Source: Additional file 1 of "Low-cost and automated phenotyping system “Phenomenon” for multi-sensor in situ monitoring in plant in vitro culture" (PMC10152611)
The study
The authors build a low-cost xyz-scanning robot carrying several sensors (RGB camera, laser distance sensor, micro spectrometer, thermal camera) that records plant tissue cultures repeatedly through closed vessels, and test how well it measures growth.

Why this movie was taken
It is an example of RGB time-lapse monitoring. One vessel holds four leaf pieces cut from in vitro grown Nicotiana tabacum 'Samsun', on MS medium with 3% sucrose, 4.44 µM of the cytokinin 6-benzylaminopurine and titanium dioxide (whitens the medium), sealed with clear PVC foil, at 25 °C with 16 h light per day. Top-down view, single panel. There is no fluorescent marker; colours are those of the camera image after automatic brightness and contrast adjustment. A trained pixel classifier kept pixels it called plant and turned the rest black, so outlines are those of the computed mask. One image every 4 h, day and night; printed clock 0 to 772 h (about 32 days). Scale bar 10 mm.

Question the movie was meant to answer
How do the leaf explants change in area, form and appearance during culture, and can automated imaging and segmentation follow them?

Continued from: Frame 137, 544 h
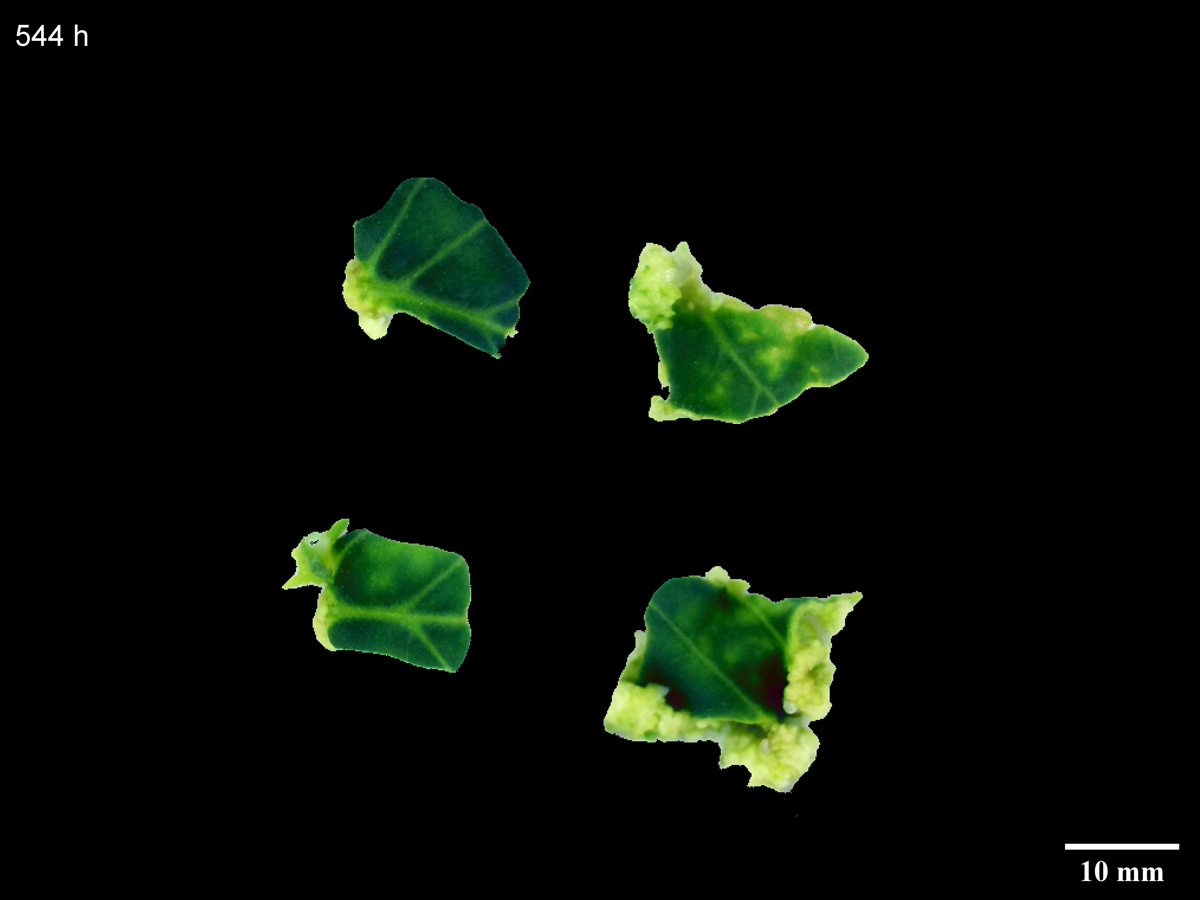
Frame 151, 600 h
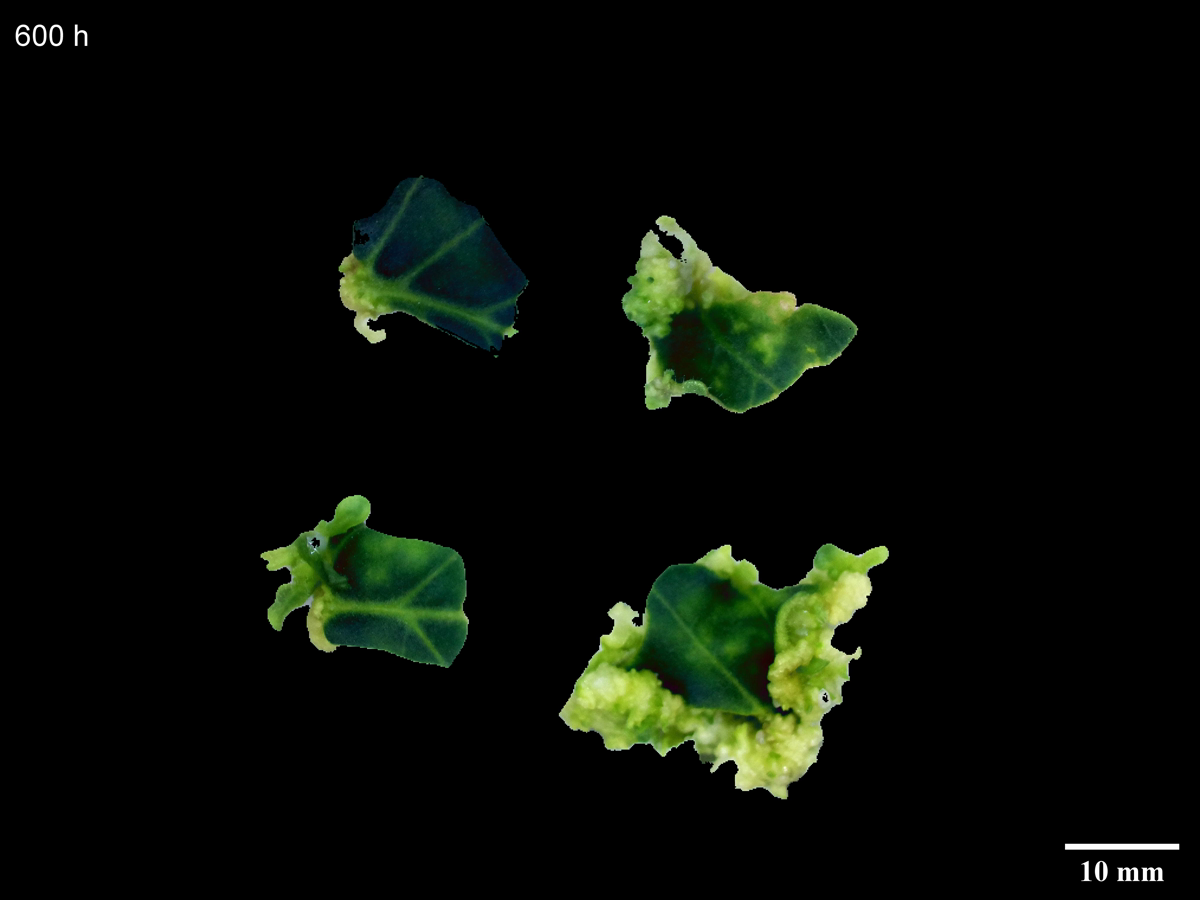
Organ formation is overtaking simple callus growth in the lower-left explant. Its outgrowth widens from about 9 to 14 mm from tip to tip, and by 600 h separates into several green, elongated lobes, one with a rounded, blade-like tip. Such lobes radiating from the end of a lateral vein are most likely young leaves of one or more adventitious shoots, although the shoot apex itself is hidden. Their greenness suggests that chloroplasts are developing.

In the lower-right explant, callus widens outward along most of the margin, and greener, lobed projections extend from its upper right corner, mainly after 580 h. These may also be early leaves, with organs forming among still-proliferating cells. The upper-right callus gains green flecks. The margin of its old blade beside the lower corner rolls up over the blade from about 550 h, exposing a paler, hairy strip that is probably the lower leaf surface; this confirms curling rather than tissue loss.

Open rings and hooks appear in the palest callus of both upper explants, because the mask drops tissue it had included as a solid knob at 544 h; they are not new organs. A small green point appears on the upper-left callus by about 592 h. The old blades barely grow. Their darkening at 600 h recurs in two of every six images, matching the daily 8 h dark period, so it reports lighting rather than pigment change or death.

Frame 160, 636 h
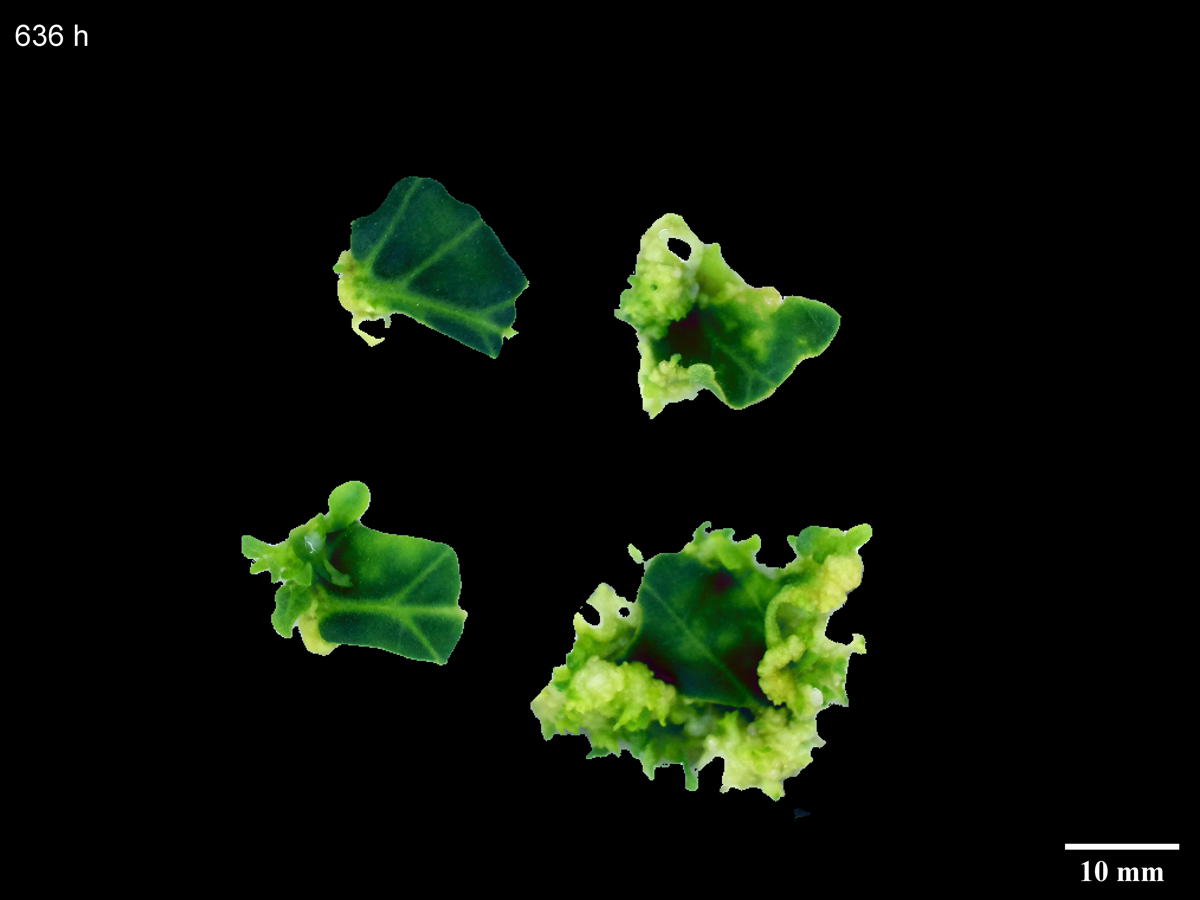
Shoot organogenesis is spreading through the callus, most clearly in the lower-right explant. Its fairly blunt margin breaks into green, pointed projections, first as small points on the upper and lower margins by about 604–612 h and then as distinct tapering outgrowths by 628–636 h. Green, tapering outgrowths are most likely leaf primordia or young leaves from many adventitious shoot meristems, although some could be abnormal, callus-like organs. Lumpy pale tissue remains between them, so callus and organs probably grow side by side.

In the lower-left explant, the existing lobes lengthen by 1–2 mm and multiply into a rosette-like cluster, one lobe overlying the old blade. This strengthens the young-shoot reading. The upper-right callus enlarges at its lower corner as its blade tip draws inward and the hairy, rolled margin beside it widens into a flap, which fits continued curling. In the upper-left piece only the green point on the callus changes, extending by about half a millimetre.

A dark patch deepens on the old lower-right blade beneath the rising upper outgrowth, favouring shade, though pigment or browning remains possible. The upper-left blade's return to green supports the lighting explanation.

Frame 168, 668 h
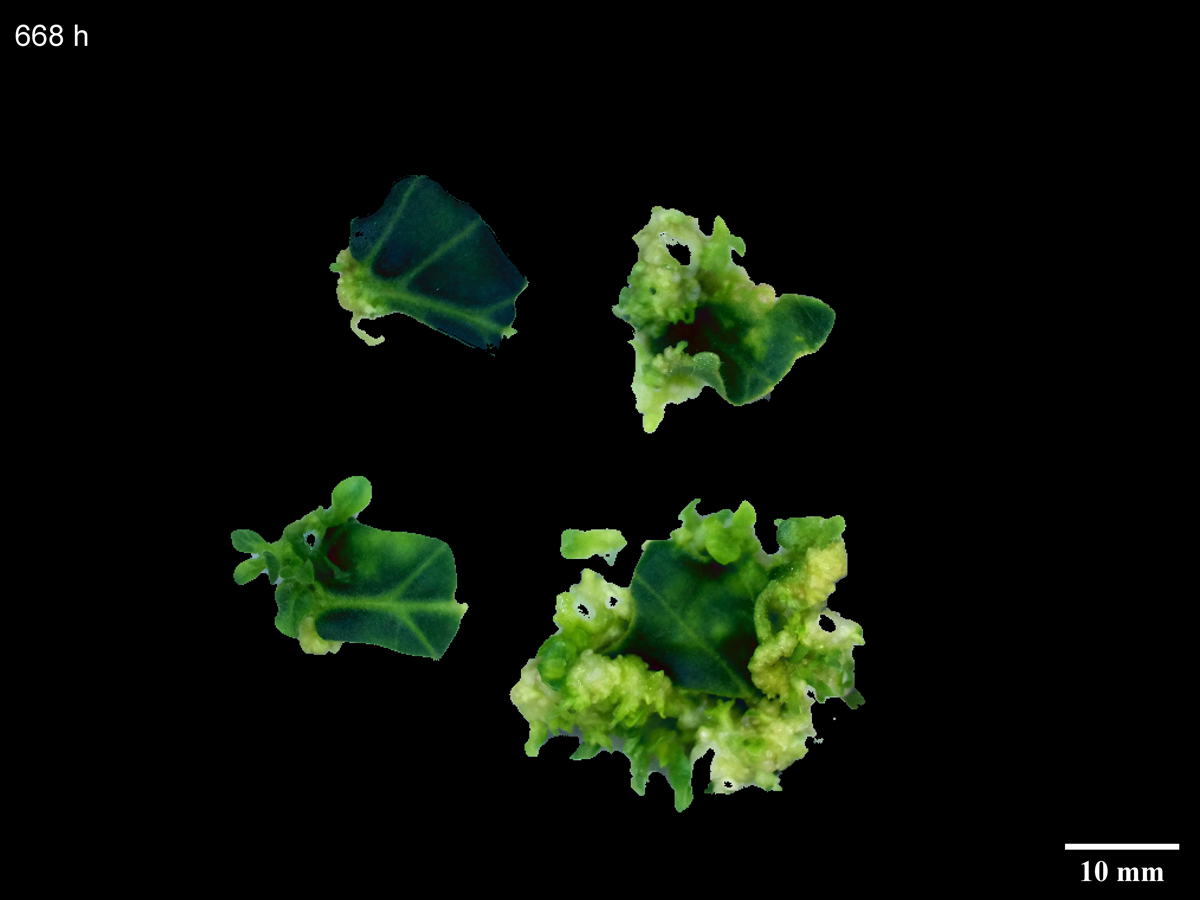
Young organs are now expanding faster than the callus that bears them. In the lower-right explant, the pointed projections on the upper margin enlarge into green lobes, one of them rounded and lying over the old blade from about 652 h. Another rounded green lobe emerges on the left-hand callus, and the lower-edge projections broaden and lengthen by about 2 mm. This progression from points to flattened lobes supports leaf primordia, probably enlarging by both division and turgor-driven cell expansion.

Beside the upper left corner, a green structure extends from about 1.5 to 5.5 mm. It is probably a leaf of which the mask shows only the middle: its base is missing and its outer end is cut straight across. The apparent fourfold lengthening therefore cannot be read as growth.

In the lower-left cluster, the leftmost lobe resolves into rounded blades on narrower bases, the clearest young-leaf form so far. A green bump at the upper edge of the upper-right callus, present by 636 h, sharpens after about 656 h and carries two pointed lobes by 660 h, so this piece is probably starting organogenesis. The upper-left piece still shows mainly callus, with one tiny green, finger-like projection that could be callus or an early primordium.

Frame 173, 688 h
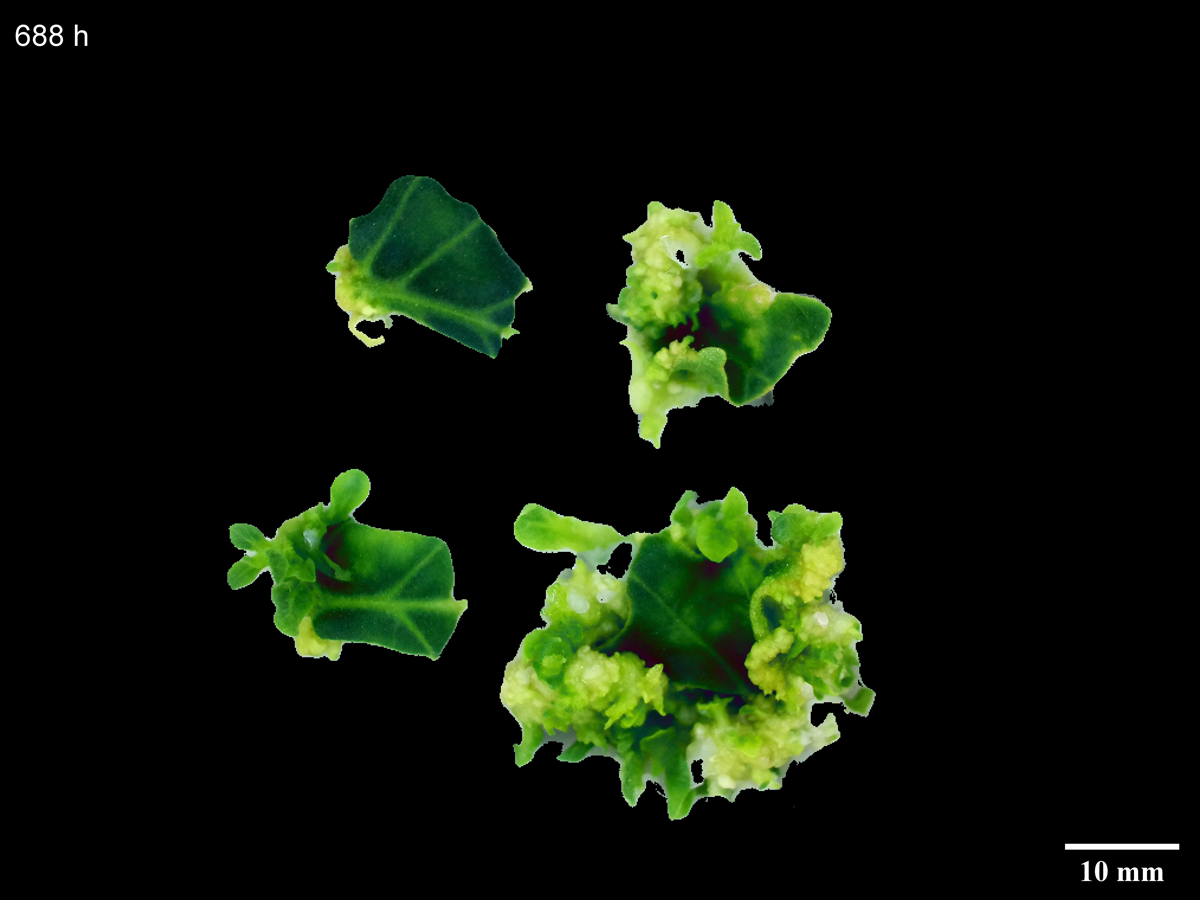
Young leaves continue to lengthen while the old blades stay nearly static. In the lower-right explant, the green organ beside the upper left corner now spans about 10 mm, with a rounded blade-like tip and a narrow base that joins it to the explant by 684 h. This supports the leaf reading and the earlier suspicion that the mask omitted parts of it. Its tip advances about 2 mm between 672 and 676 h, just as the dim images of the dark period give way to bright ones; better segmentation of the straight-cut end, or unfolding, probably explains most of this. The further advance of 1.5–2 mm by 688 h is more gradual and fits cell expansion or unfolding. Upper-margin lobes and a projection at the right edge extend by about 1 mm.

The upper-right explant's two-pointed projection broadens and gains a third lobe, so that small leaves appear to radiate from one centre, strengthening the case for organogenesis there. Its lower callus tip extends by about 1.5 mm. The lower-left leaves lengthen only slightly. The upper-left piece remains callus-bearing without recognizable shoots, but its short green projection persists and a pale bump begins at the opposite blade corner from about 676 h. Callus holes filling mostly reflects segmentation, so total growth is easily overestimated.

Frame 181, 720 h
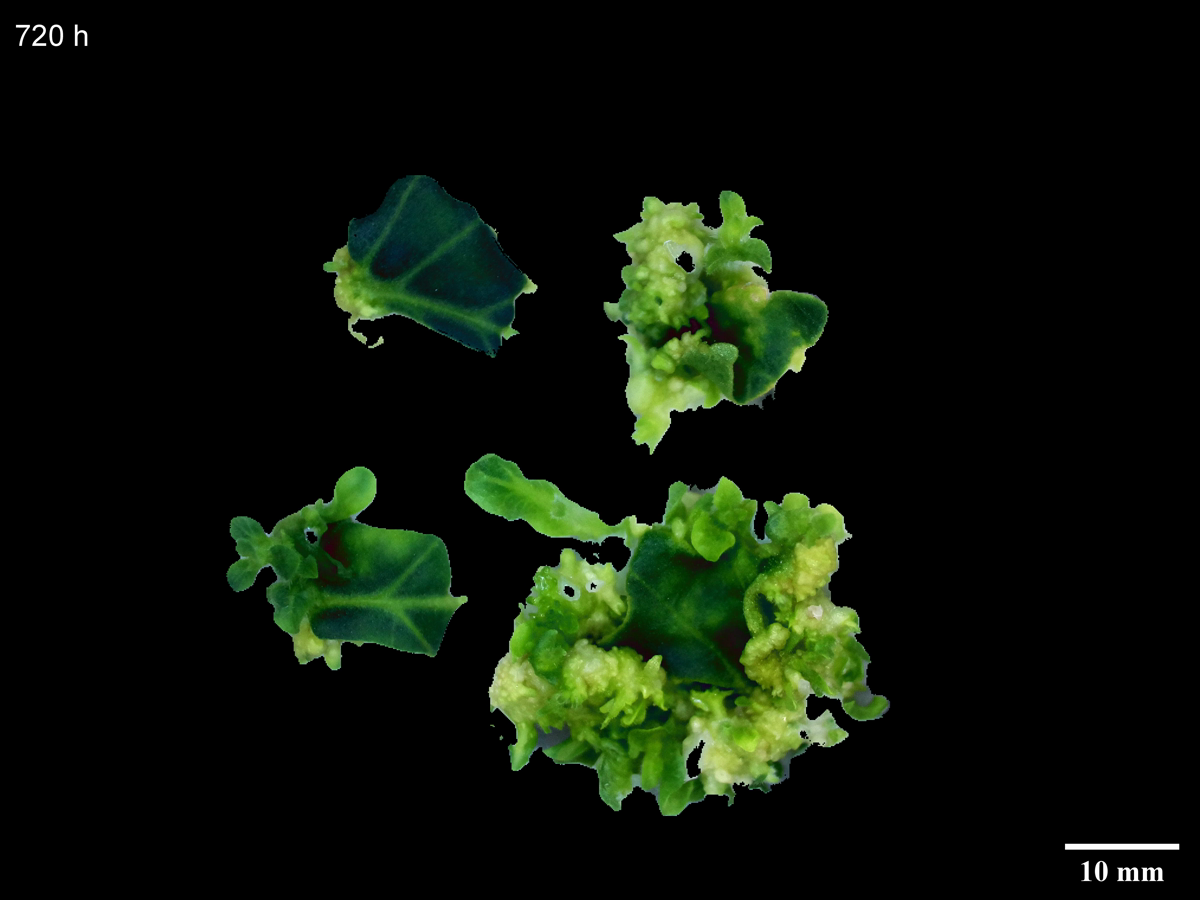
Leaf growth outpaces callus spread, most clearly in the lower-right explant. The long leaf at its upper left corner goes from about 10 to 14 mm in apparent length, its midrib becomes easier to see and its margin turns wavy. Its tip travels about 6 mm in all, more than half of it between 688 and 700 h as the leaf swings upward and outward, and moves again from about 716 h. Both spells fall around a dark period, with only about 1 mm of travel in the light hours between, so unfolding or reorientation adds to growth. The remaining extension fits continuing cell expansion.

The right-edge projection lengthens by about 1.5 mm and gains a rounded tip on a narrow base, while several lower-edge lobes broaden, strengthening the young-leaf reading. Green points also emerge on the left-hand callus, probably new primordia.

In the upper-right explant, the forked organ extends by about 1 mm and becomes more lobed. A pale bump grows on its old blade's margin, probably new callus, showing that mature leaf edges remain competent. The upper-left piece does the same: its far blade corner bears a growing pale bump, while its green projection stays about a millimetre long. The lower-left leaves widen only slightly, and the free margin of that old blade begins to draw inward at 720 h.

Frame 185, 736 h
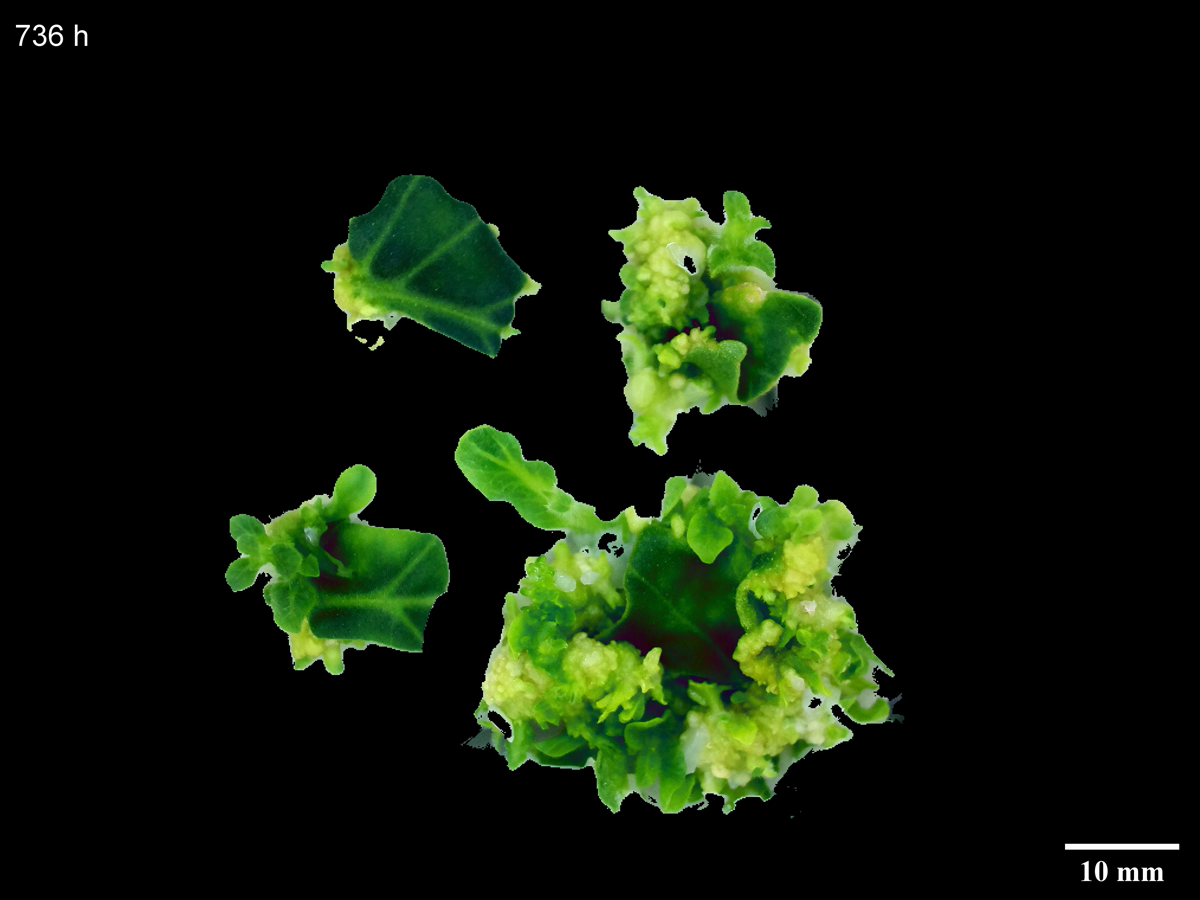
The long leaf on the lower-right explant is still reorienting, while the surrounding callus and shoots add tissue slowly. Its tip swings upward and outward by about 2.5 mm up to 728 h, then moves only about 0.3 mm by 736 h. That fast-then-slow course again follows a dark period and suggests unfolding or unequal growth of the leaf base, with only part of the apparent lengthening being real growth.

Elsewhere on this piece, a lobe over the old blade gains a more pointed tip, a narrow green organ emerges at the right edge above the rounded one, and the upper right corner, where green rounded lobes are now clear, spreads by about 1 mm. These support continued leaf expansion. The darkened zone of the old blade widens beneath the raised callus; shade is likely, though browning or pigment cannot be excluded.

The lower-left old blade is bending out of view. The projecting end of its main vein disappears between 720 and 728 h, and the margin there then retreats steadily, by about 2.5 mm in these 16 h. The new edge cuts across vein and blade without the usual pale rim, as a fold would, so downward curling is likelier than tissue loss. Its young leaves barely change. The upper-right callus corner extends by about 1 mm as its blade tip pulls slightly inward. The upper-left piece shows no recognizable shoot.

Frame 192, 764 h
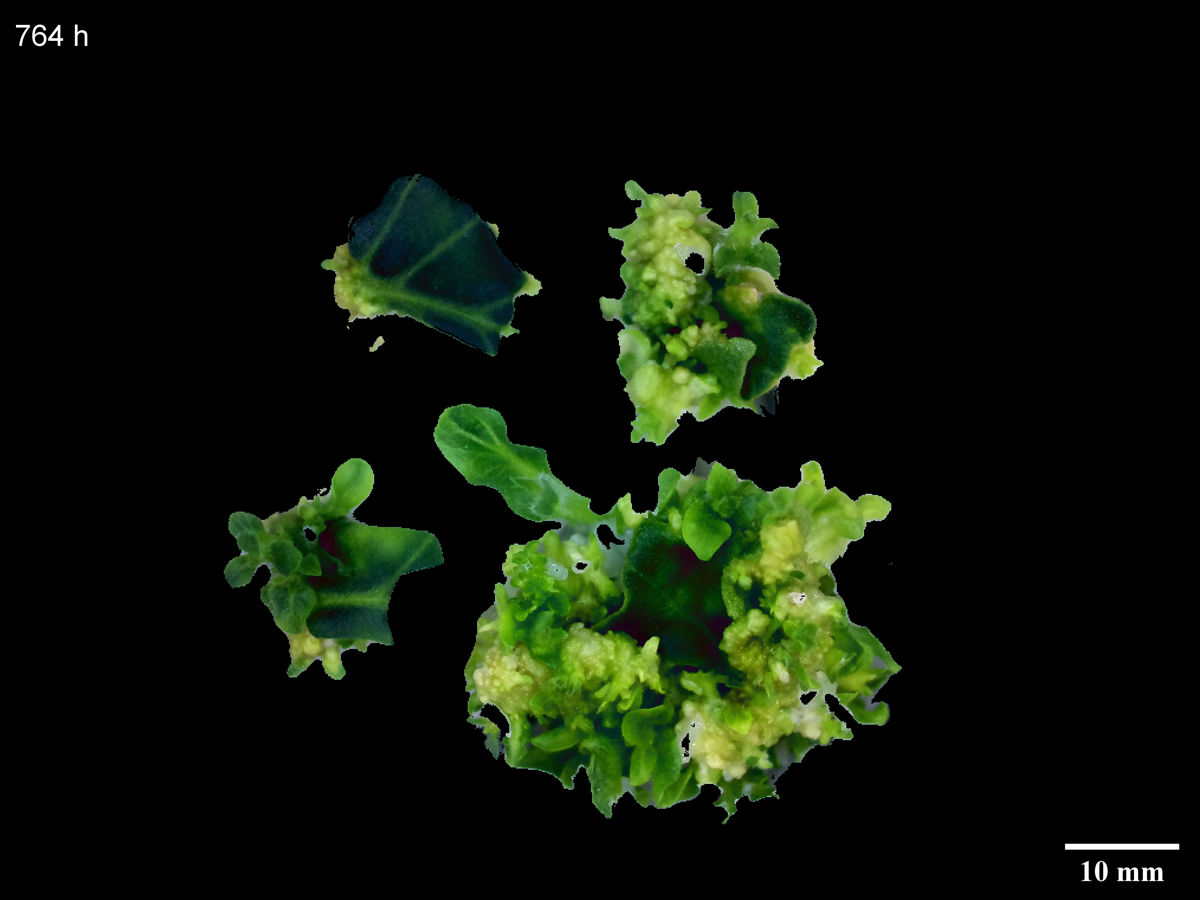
Regenerated leaves keep expanding while an old blade changes shape. At the upper right corner of the lower-right explant, a cluster that already bore rounded green lobes spreads by about 2–2.5 mm, and by 756–764 h two narrower lobes stand out from it, one with a rounded blade-like tip. These are probably young leaves unfolding from one or more shoots. Its long leaf again swings outward and upward by about 2.3 mm through the dark period, mostly by 752 h, then nearly stops in the light; this fits repeated reorientation with modest growth. The left side of this explant also spreads by about 1–1.5 mm as a broad green blade emerges from beneath the callus.

In the lower-left explant, the old blade's free margin keeps retreating, by another 4 mm at the main vein, and becomes deeply concave, leaving one corner as a point. The movement is continuous through dark and light rather than sudden. With no browning or torn edge, curling out of view is likelier than tissue loss, perhaps from unequal expansion of the two leaf surfaces. Projected area therefore falls by about a tenth without implying loss of living tissue.

The upper-right explant's blade-margin bump becomes pointed, and a small rounded knob rises from its callus. The upper-left explant still shows no recognizable shoot.

